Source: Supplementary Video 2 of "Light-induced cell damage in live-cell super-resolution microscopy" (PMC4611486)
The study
The authors irradiate small groups of cultured cells with laser light at intensities and wavelengths used in single-molecule localization microscopy, then follow the cells for 20-24 h under standard culture conditions to see how they fare.

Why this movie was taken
It is one of three example movies used to sort cell responses into categories. The cells are U2OS (human osteosarcoma); whether wild type or a stably transfected line is not stated for this movie. Cells inside the red rectangle, shown only at the beginning, received 514 nm light at 0.49 kW/cm² for 240 s before filming; cells outside it were not irradiated and can serve as neighbours for comparison. Single panel, greyscale transmitted-light images (phase contrast by appearance), no fluorescent marker shown. Recorded in an automated live-cell recorder; the methods give 0.2 images per min (one every 5 min), but the interval between movie frames and the exact start and end times are not stated, and no clock is printed. Scale bar 50 µm.

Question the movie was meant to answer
How do the irradiated cells behave over the hours after irradiation, in shape, movement, attachment and division, compared with cells outside the rectangle?

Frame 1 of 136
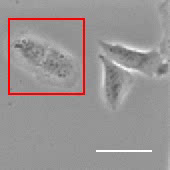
U2OS cells are adherent and migratory: integrin adhesions anchor them to the substrate, actin polymerisation pushes out thin lamellae, and actomyosin contraction pulls the rear forward. Roughly once a day a healthy cell loosens its adhesions, rounds up, divides and respreads. The experiment asks whether 514 nm light disrupts this routine. The dose is about 118 kJ/cm², roughly a thousand times the 100 J/cm² at 514 nm beyond which another human tumour line lost colony-forming ability, and in that work the harm was attributed to reactive oxygen species made by intrinsic absorbers such as flavins and porphyrins [PMC2869222]. The outcome here could be recovery, arrest or death.

At the start, the irradiated material is still attached and well spread: two granular central regions together span nearly 60 µm, and a broad, thin margin extends the whole to roughly 75 µm. These are probably two touching cells, perhaps sisters, although no clear boundary rules out one large binucleate cell. There is no rounding, blebbing or detachment yet. The granules may be vesicles, lipid droplets or mitochondria, and without a pre-irradiation frame they cannot be called damage.

The unirradiated neighbours are narrower, one elongated and one wedge-shaped, with tapered ends suggesting polarised, contractile cells. Their bright phase halos indicate thicker edges than the irradiated cells have. That contrast could reflect an early light effect or ordinary variation in spreading; later movement and division should help tell which.

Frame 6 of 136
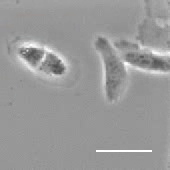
The irradiated cells are pulling in while their neighbours keep migrating. Their granular bodies shorten from nearly 60 to under 50 µm and thicken, giving darker interiors and a brighter halo. The contraction is steady, starting at one end and then involving both halves. A faint outline persists where the margin lay, perhaps thin lamella or membrane left on the substrate. Actomyosin tension is probably outpacing weakened adhesion or protrusion, as oxidative stress could cause, but the frames cannot show the mechanism. The sharpening bright cleft now favours two cells over one binucleate cell. Daughters finishing division would normally spread, so this looks more like stress. Small bright vesicles or vacuoles appear at one end; there is no clear blebbing.

The elongated neighbour abruptly releases its long tail, recoils into a compact oval, then re-extends without dividing. The wedge-shaped cell pushes a blunt protrusion from its formerly tapered tip. Neighbours therefore retract and recover, whereas the irradiated pair has only retracted so far.

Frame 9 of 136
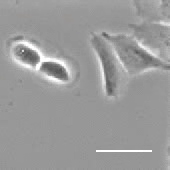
The irradiated cells are now gathering into two compact, thicker bodies. Each slims slightly, its dark interior going from about 12 to 10 µm across, and a notch opens where they meet, most clearly between the second and third of these four frames. One body lengthens from about 19 to 25 µm and they shift apart, so the pair draws out to nearly 57 µm; this is not respreading. Their granular texture gives way to a more uniform dark interior, as expected when cytoplasm piles up over a smaller footprint; one bright vesicle persists. Cortical actomyosin tension is probably still dominating. The narrowing junction supports two cells, and without a preceding mitotic rounding this need not be cytokinesis.

A dark, ruffle-like fold strengthens on the faint margin outside one cell, so that margin may be living lamella rather than abandoned membrane, as I suggested earlier. The cells are therefore not clearly dying.

The unirradiated elongated cell spreads a broad lamella behind a dark ruffling edge, while the wedge-shaped neighbour slims its body and extends a thin sheet toward it.

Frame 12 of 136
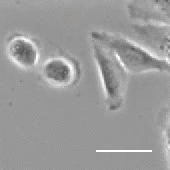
The irradiated pair has come apart, settling that these are two separate bodies. The break is abrupt, within one frame: the last bright junction opens, and each cell springs back into a compact form, as expected when tension across an adhesion or a residual bridge is suddenly released. A small nub left on one facing side may be a retracted remnant. Sisters parting after an earlier division remain possible, but no mitosis was seen.

After that the change is slower. Both bodies broaden by 2-3 µm, to an average of about 16-17 µm across, their interiors lighten and their halos soften, so they are probably flattening slightly as contraction eases. Dark crescents at their outer margins suggest that thin, ruffling lamella persists there. Neither cell blebs or floats off, so adhesion holds, but neither has truly respread.

The unirradiated neighbours stay more dynamic, and by migrating they have exchanged outlines: the cell that began wedge-shaped is now slim and elongated, and the one that began elongated, and recoiled early on, is now the wedge; I name them by these new shapes from here on. The elongated cell pushes out a new ruffling tip of roughly 10 µm, while the wedge-shaped cell advances its front past that cell's other end.

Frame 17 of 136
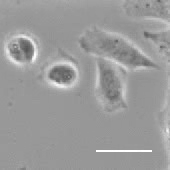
The irradiated cells remain contracted, so the slight flattening I inferred earlier did not become recovery. One body becomes more oval rather than smaller, narrowing from about 17 to 15 µm while lengthening to about 23 µm, and its outer ruffle-like crescent fades, leaving a thin line that may be a folded lamella or retraction fibre. The other rounds up, and its contents gradually separate into a paler, vesicle-bearing side and a darker side, sharply divided only in the last frame. This could be organelle displacement or vacuolation under stress, but the nucleus cannot be identified. Both still appear attached, without clear blebbing.

The unirradiated wedge-shaped cell completes a migration step: it fans its narrow tip into a broad, ruffled lamella advancing about 10 µm, while its long tail releases abruptly partway through. The elongated cell likewise lets go at its upper end, shortens and flattens, widening its lower lamella. Rear release in these neighbours accompanies new protrusion, probably Rac- and Arp2/3-driven; the irradiated cells show no such compensation.

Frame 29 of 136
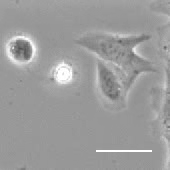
One irradiated cell abruptly rounds into a compact, highly refractile sphere about 16 µm across, in the final step after a long spell with little change in shape. It stays in place, and fine specks and a spike around it look like retraction fibres, so it is probably still loosely tethered. Mitotic rounding, stress-induced loss of adhesion and early death could each look like this; without visible chromosomes, a cleavage furrow or blebs, I cannot choose.

Its partner stays round and attached. Its sharp two-part interior blurs and partly returns, so the separation I described earlier was not a lasting reorganisation. Small dark protrusions come and go at its edge, and the other cell's lamella kept changing until it rounded, so actin remained active in both, though without respreading.

The unirradiated wedge-shaped cell repolarises: its fanned front tapers while two new arms grow beside its former tail, giving competing fronts. The elongated cell slims its body but keeps a thin, smooth lamella.

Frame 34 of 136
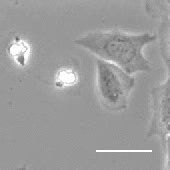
The second irradiated cell now collapses as its partner did, and both change shape in a way that favours death over mitotic rounding. It holds its round, dark form for one more frame, then contracts within about two frames into a small refractile body. The already rounded cell loses its smooth outline. Both become lobed, with changing dark knobs and, on the later cell, a wedge about 8 µm long. These are probably blebs: in apoptosis, caspase-activated ROCK1 drives actomyosin contraction that tears cortex from membrane. Mitotic cells can also bleb, but neither shows a clear furrow or two respreading daughters. Membrane permeability and caspase activity cannot be read here. Both stay nearly in place, and a faint thread between them may be a retraction fibre.

The unirradiated wedge-shaped cell flattens, revealing its oval nucleus, and fills in the notch between its arms by roughly 8 µm. The elongated cell appears to extend a ruffling lamella along its flank. The neighbours' continued motility argues against a culture-wide failure.

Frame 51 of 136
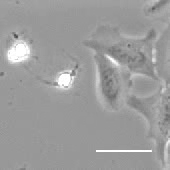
Death now looks more likely than division for the irradiated cells, because neither produces separated daughters or respreads. The later cell absorbs its wedge-like protrusion early and becomes a lobed, refractile body that barely moves. Its partner shrinks from about 17 to 13 µm across, then holds its shape, with dark processes along the thread and on its far side. These are probably retraction fibres or stalled blebs keeping it tethered. Such quiescence fits actomyosin running down after apoptotic blebbing, although prolonged mitotic arrest or another form of death cannot be excluded.

The unirradiated cells instead build contacts. The wedge-shaped cell abruptly throws out a lamella of about 10 µm on its free flank, yet its nucleus shifts roughly 10 µm the opposite way as its arms merge into a front that meets incoming cells. Another cell's arm reaches the elongated cell, enclosing a cell-free gap about 25 µm wide. Bright seams mark abutting edges; cadherin adhesion there is plausible but not shown.

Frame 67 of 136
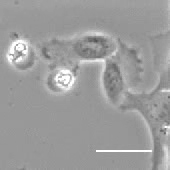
Both irradiated cells now look terminal, their membranes ballooning in turn. The cell that collapsed later goes first, abruptly; its partner follows slightly afterward with a small dark bulge that widens. Each ends with a smooth, pale blister almost 20 µm across beside a shrunken, lobed remnant that stays in place. Unlike the earlier knobs, the blisters persist, suggesting that the membrane has lifted off a failing cortex and filled with dilute fluid. This fits apoptosis progressing to secondary necrosis, although primary necrosis remains possible and membrane rupture needs a permeability dye. Prolonged mitotic arrest is now unlikely.

The neighbours' contacts prove short-lived. The wedge-shaped cell peels from the elongated cell's flank, tries a front on its free side, and releases the cells behind it. It then abruptly drops that front, moving its nucleus about 17 µm toward the dying pair; its lamella reaches the nearer corpse's edge, without visible engulfment. The elongated cell sends a ruffling lamella into the vacated space, so motility remains intact.

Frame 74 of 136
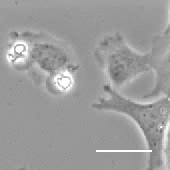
The wedge-shaped neighbour finishes its move into the space between the two corpses. It breaks abruptly from the elongated cell and draws its rear into a thick body about 24 µm across, while its front lamella stays attached. It then flattens again, its nucleus having travelled almost 40 µm overall. This brief rounding is therefore rear release and actomyosin recoil, not mitosis. Its thin margins now border both corpses. Non-professional phagocytes can engulf apoptotic cells, but here the refractile remnants remain in place and undiminished, so contact or crawling around them is all that is shown.

The irradiated cells show no recovery. Their pale blisters persist, partly obscured by the neighbour.

The elongated cell also repolarises: its lower end lets go of the adjoining cell, its body shifts roughly 15 µm upward, and its ruffling front swings to its newly freed side. The adjoining cell then extends a branched, pointed protrusion. Separation followed by new fronts fits contact inhibition of locomotion, though loss of confinement alone could suffice.

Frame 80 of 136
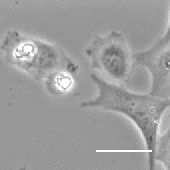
The wedge-shaped neighbour now goes beyond touching the first corpse: it spreads around it and draws it inward. It first thickens into an angular body while its ruffles extend round the corpse's far side. It then flattens quickly and surrounds the corpse with thin lamella, after which the remnant moves about 6 µm toward the neighbour's body. Attachment to the lamella and actin-driven rearward transport could explain this, as could an early attempt at engulfment; phase contrast cannot show whether the corpse lies on top or inside. It stays refractile, so digestion is not shown. Its pale blister is no longer traceable, either covered or lost, while the second corpse stays put with its blister.

The elongated cell releases the cell on its right early, recoils into a compact oval, then spreads a lamella all round. The adjoining cell advances roughly 10 µm, fills the web between its prongs and thins its tail. The unirradiated cells thus remain motile, and neither irradiated cell recovers.

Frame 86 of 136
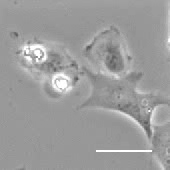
The wedge-shaped neighbour now carries the first corpse with it, which strengthens the case for firm attachment or uptake over mere crawling past. The corpse first shifts about 5 µm outward as the far-side ruffles thin. In a single frame that end then recoils, and the corpse jumps about 11 µm back toward the second corpse, followed by the nucleus. A dark scrap stays behind: it is the small knob that has stood in the same place beside this corpse since it collapsed, so it is probably corpse debris still fixed to the substrate, from which the corpse has now been pulled away. Meanwhile the neighbour builds a ruffled front on its opposite side, so the transport looks like ordinary rear release plus repolarisation. The corpse remains refractile, so internalisation and digestion are still unproven. The second corpse barely moves and keeps its pale blister.

The cell on the elongated cell's right withdraws abruptly, and the adjoining cell soon pushes a stubby protrusion into the vacated space, as loss of confinement would allow. It later shortens its tail. The elongated cell widens its ruffling lamella on the side facing the corpses. The unirradiated cells remain adhesive and contractile.

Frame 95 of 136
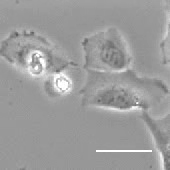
The wedge-shaped neighbour reverses course, and the first corpse reorients with it. The ruffled front I described facing the other cells thins into a trailing edge, while a broad ruffling lamella advances about 15 µm the other way, past the scrap left behind earlier. Dark perinuclear material appears to shift forward past the corpse. The two-lobed corpse turns gradually, then faster at the end, to lie almost upright, and ends about 7 µm nearer the second corpse. It thus lags behind the advancing cell. A loosely held body carried by actin flow, or a moving phagosome, could turn like this; persistent refractility leaves uptake unproven. The second corpse barely moves and keeps its blister, so there is still no recovery.

The adjoining cell withdraws its right-hand arm and pulls its body about 15 µm inward, thickening along its lower margin. It then extends a ruffled lamella into the vacated space. The elongated cell flattens, exposing its nucleus, and forms a straight bright seam against it. Both remain contractile and protrusive.

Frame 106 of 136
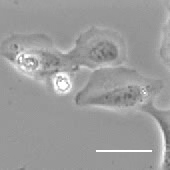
The wedge-shaped neighbour reverses again, and its contents rearrange around the first corpse. Dark, granular material, probably the nuclear region, comes to lie on the corpse's other side, toward the elongated cell, while the recently ruffling front becomes smooth. The two-lobed corpse turns nearly a quarter-turn, mostly in the first half, and shifts about 7 µm the opposite way. The debris scrap, fixed in place until now, also comes loose: as the ruffles over it die down it moves about 10 µm inward within a few frames and settles beside the corpse. Debris and corpse being gathered together, and the corpse rotating with the surrounding cytoplasm, strengthen the case for uptake or tight capture, probably by rearward actin flow; the corpse's softer halo fits this too, but could reflect orientation, and degradation is not shown.

The elongated cell ruffles toward this neighbour, touches its tip, then rapidly builds a junction about 10 µm wide. The two cells look continuous there, but overlapping lamellae are likelier than fusion. The adjoining cell draws in its right-hand lamella and sharpens a ruffled tip on the opposite side.

The second corpse stays refractile and in place, but its blister's lower-left outline disappears in the last step, through collapse, rupture or displacement. Neither irradiated cell recovers.

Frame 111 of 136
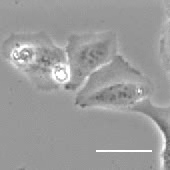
The second corpse, almost stationary until now, is taken up into the moving neighbours' territory. The wedge-shaped cell spreads a thin ruffling lamella beside and below it, and mainly from the third step onward the corpse moves about 8 µm inward. This resembles the capture and rearward transport of the first corpse, which meanwhile shifts about 8 µm outward with its lobes intact. Actin flow acting on an attached body is likely. The second corpse stays highly refractile, so engulfment is unproven, and its blister can no longer be made out.

The elongated cell ruffles along its upper edge, then advances toward the wedge-shaped cell, its nucleus following by roughly 10 µm. A bright seam emerges where the two had looked continuous, supporting overlap rather than fusion. It also pushes a ruffle-tipped lamella past the second corpse, filling the gap and lengthening its seam with the adjoining cell. That cell withdraws its right-hand protrusion and raises a new ruffled peak behind the elongated cell.

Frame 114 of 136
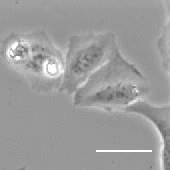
The wedge-shaped neighbour now seems to hold both corpses within its outline, one on each side of its dark, granular perinuclear region. The second corpse moves about 10 µm inward, more than half of it in the first step, then slows. As it does, the bright seam with the elongated cell extends past it, with at most a strip of cytoplasm a few micrometres wide between corpse and seam, suggesting that the wedge-shaped cell rather than the elongated one has taken possession; the corpse's halo overlaps this strip, so the border is not certain. Rearward actin flow on an attached body, or early phagosome transport, could give this decelerating inward path. Strong refractility persists, so uptake is still unproven. The first corpse drifts about 5 µm outward and its two lobes become less distinct, perhaps by turning or breaking up.

The elongated cell follows, its nucleus moving about 8 µm toward the lower end of the seam, while the dark ruffle there fades. The seam itself dims by the end, as expected if the margins thin or overlap. The adjoining cell blunts its pointed tip and narrows its peak. The unirradiated cells remain motile.

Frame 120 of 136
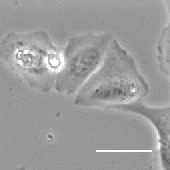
The wedge-shaped neighbour gathers both corpses toward its centre. The first reverses its outward drift and moves up to about 9 µm inward, mostly in the first four steps, while a thin lamella spreads beyond it. The second stays still for two steps, then shifts about 6 µm, largely along the border with the elongated cell. They end about 7-8 µm closer together, with dark perinuclear material between and below them. Rearward actin flow or microtubule-based phagosome transport could produce this. Both remain refractile, and the second's halo now hides any strip of cytoplasm beyond it, so which cell holds it cannot be read.

The elongated cell sends a rounded lamella about 6 µm beneath the second corpse, led briefly by a dark ruffle and apparently overlapping the wedge-shaped cell. Its seam with the adjoining cell becomes more continuous, while that cell's free edge ruffles and bulges outward. The unirradiated cells thus keep their protrusive activity; neither irradiated cell recovers.

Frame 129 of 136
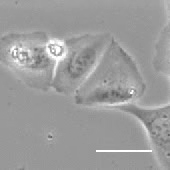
The second corpse now appears caught at the border between the wedge-shaped and elongated cells. A bright seam emerges beneath the corpse and strengthens to nearly 20 µm, running to the notch where the two cells' lower edges meet. It is probably abutting, thickened margins, though a fibre drawn out from the corpse is possible. The corpse shifts about 10 µm upward along this line, pauses midway, then moves again, perhaps pushed or dragged by opposing lamellae. Its persistent refractility favours external attachment over digestion.

The first corpse drifts about 4 µm outward, mainly late, undoing part of the earlier gathering, while dark perinuclear material occupies the space between.

The elongated cell's nucleus narrows along its straightening seam with the adjoining cell, suggesting lateral compression or stretch. The adjoining cell flattens its bulging, ruffled edge, and the cell below it advances several micrometres. The unirradiated cells stay active; neither irradiated cell recovers.

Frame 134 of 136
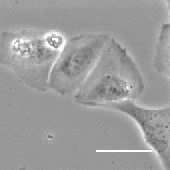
The wedge-shaped cell shifts its contents and both corpses together toward its upper margin. Its granular perinuclear region and the two corpses each move about 7-8 µm, mostly after the second step, as expected if its actin or microtubule machinery carries all three. Meanwhile, its bright seam with the elongated cell lengthens to about 30 µm and bends around the second corpse, leaving it on the wedge-shaped cell's side. The bend favours a cell border over a taut fibre from the corpse, and makes possession by the wedge-shaped cell likelier again. Both corpses stay refractile, so internalisation and digestion remain unproven.

The elongated cell probably presses against this border: its nucleus moves about 5 µm toward it, and the seam's lower end shifts the same way. The adjoining cell's flattened perinuclear region rounds and moves inward while its free edge ruffles, so tension in it may be redistributing. The unirradiated cells remain motile; neither irradiated cell has recovered or divided.

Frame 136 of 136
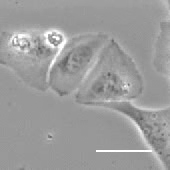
The wedge-shaped cell continues carrying the corpses toward its upper margin, but no longer equally: the first moves about 5 µm, the second only about 2 µm. Its border with the elongated cell stays in place and brightens, so the second corpse is probably held against that junction. The first corpse's lobes are redrawn as a pale round body with a dark rim, through turning or swelling. Both remain refractile, leaving uptake and digestion unproven.

The elongated cell switches its ruffling from its upper edge to its lower corner, while the adjoining cell's ruffled free edge smooths and its perinuclear region moves about 4 µm inward. Both keep remodelling actin.

Over the movie, both irradiated cells contracted, rounded, blebbed and ballooned without respreading or dividing, which fits light-induced death, probably apoptosis with secondary necrosis. The followed neighbours stayed attached and motile, but none visibly divided, so this movie cannot show that irradiation specifically blocked division.

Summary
U2OS cells migrate by balancing integrin adhesion, actin-driven protrusion and actomyosin contraction. Here that balance failed in the two irradiated cells and persisted in their neighbours. The irradiated cells began spread (frame 1), contracted by frame 6, separated by frame 10 and stayed contracted with some edge activity. One became a refractile sphere at frame 29. The other collapsed at frames 31-32, and by frame 34 both grew lobes that were probably blebs. Large pale blisters appeared at frame 58 in the later-collapsing cell and frame 62 in its partner, fitting apoptosis followed by secondary necrosis; the authors classify this example as apoptotic. Light-generated reactive oxygen species are a likely cause, known from other work [PMC2869222] but not measured here. Meanwhile the unirradiated cells kept ruffling, releasing their rears and repolarising. One, elongated at the start and wedge-shaped from about frame 12, moved between the corpses by frame 74, surrounded one by frame 80, and had both at or within its margins by frame 136. The frame interval is unstated; if the movie spans 20-24 h, each step is roughly 9-11 min, placing collapse about 4-6 h in. One image every 5 min would give only about 11 h and halve these times.

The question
The irradiated cells contracted, stopped migrating, lost their spread shape and probably died, without respreading or visibly dividing (frames 6-34, then 58-67). They remained loosely attached rather than floating off. Neighbours stayed spread, motile and adhesive through frame 136; their brief rounding was followed by renewed spreading. The movie therefore clearly shows different shape, movement and survival for these cells. The companion movies help to read it. Non-irradiated cells, and an unirradiated neighbour of more strongly irradiated cells, round up, cleave and begin respreading within about four frames, whereas these irradiated cells never respread after frames 29-32, so their rounding was not normal mitosis. At 1.5 kW/cm² the irradiated cells instead kept their spread outline, a different fate. The division part is answered only partly: no followed neighbour visibly divided in this movie, so a specific block cannot be inferred. Two irradiated cells, no pre-irradiation frames and no death marker also limit claims about cause, frequency and mode of death.

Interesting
A neighbour surrounds and transports the corpses (frames 80-136). It also sweeps in a scrap of corpse debris that had been fixed to the substrate (frames 96-100). This could be efferocytosis, which epithelial cells and fibroblasts can perform as non-professional phagocytes [PMC7098104], or mere adhesion to moving lamellae. I am confident of capture of the first corpse, less so of the second, and unsure of uptake. Confocal imaging with membrane labels and a pH-sensitive corpse dye, with phosphatidylserine masked, would test it.

That neighbour's nucleus first travels almost 40 µm into the space between the corpses (frames 67-74). Released "find-me" signals such as ATP could attract it, but open space and contact inhibition explain the move equally well. Confidence is low. Many tracks around dying and sham-irradiated cells, with and without apyrase, would help.

The irradiated cells contract early, yet collapse only after a long plateau, one shortly after the other (frames 10-32). Damage may need to cross a threshold before death executes. The delay is clear; the mechanism is a guess. Live caspase, ROS and permeability reporters, with antioxidants or caspase inhibition, could separate these steps.

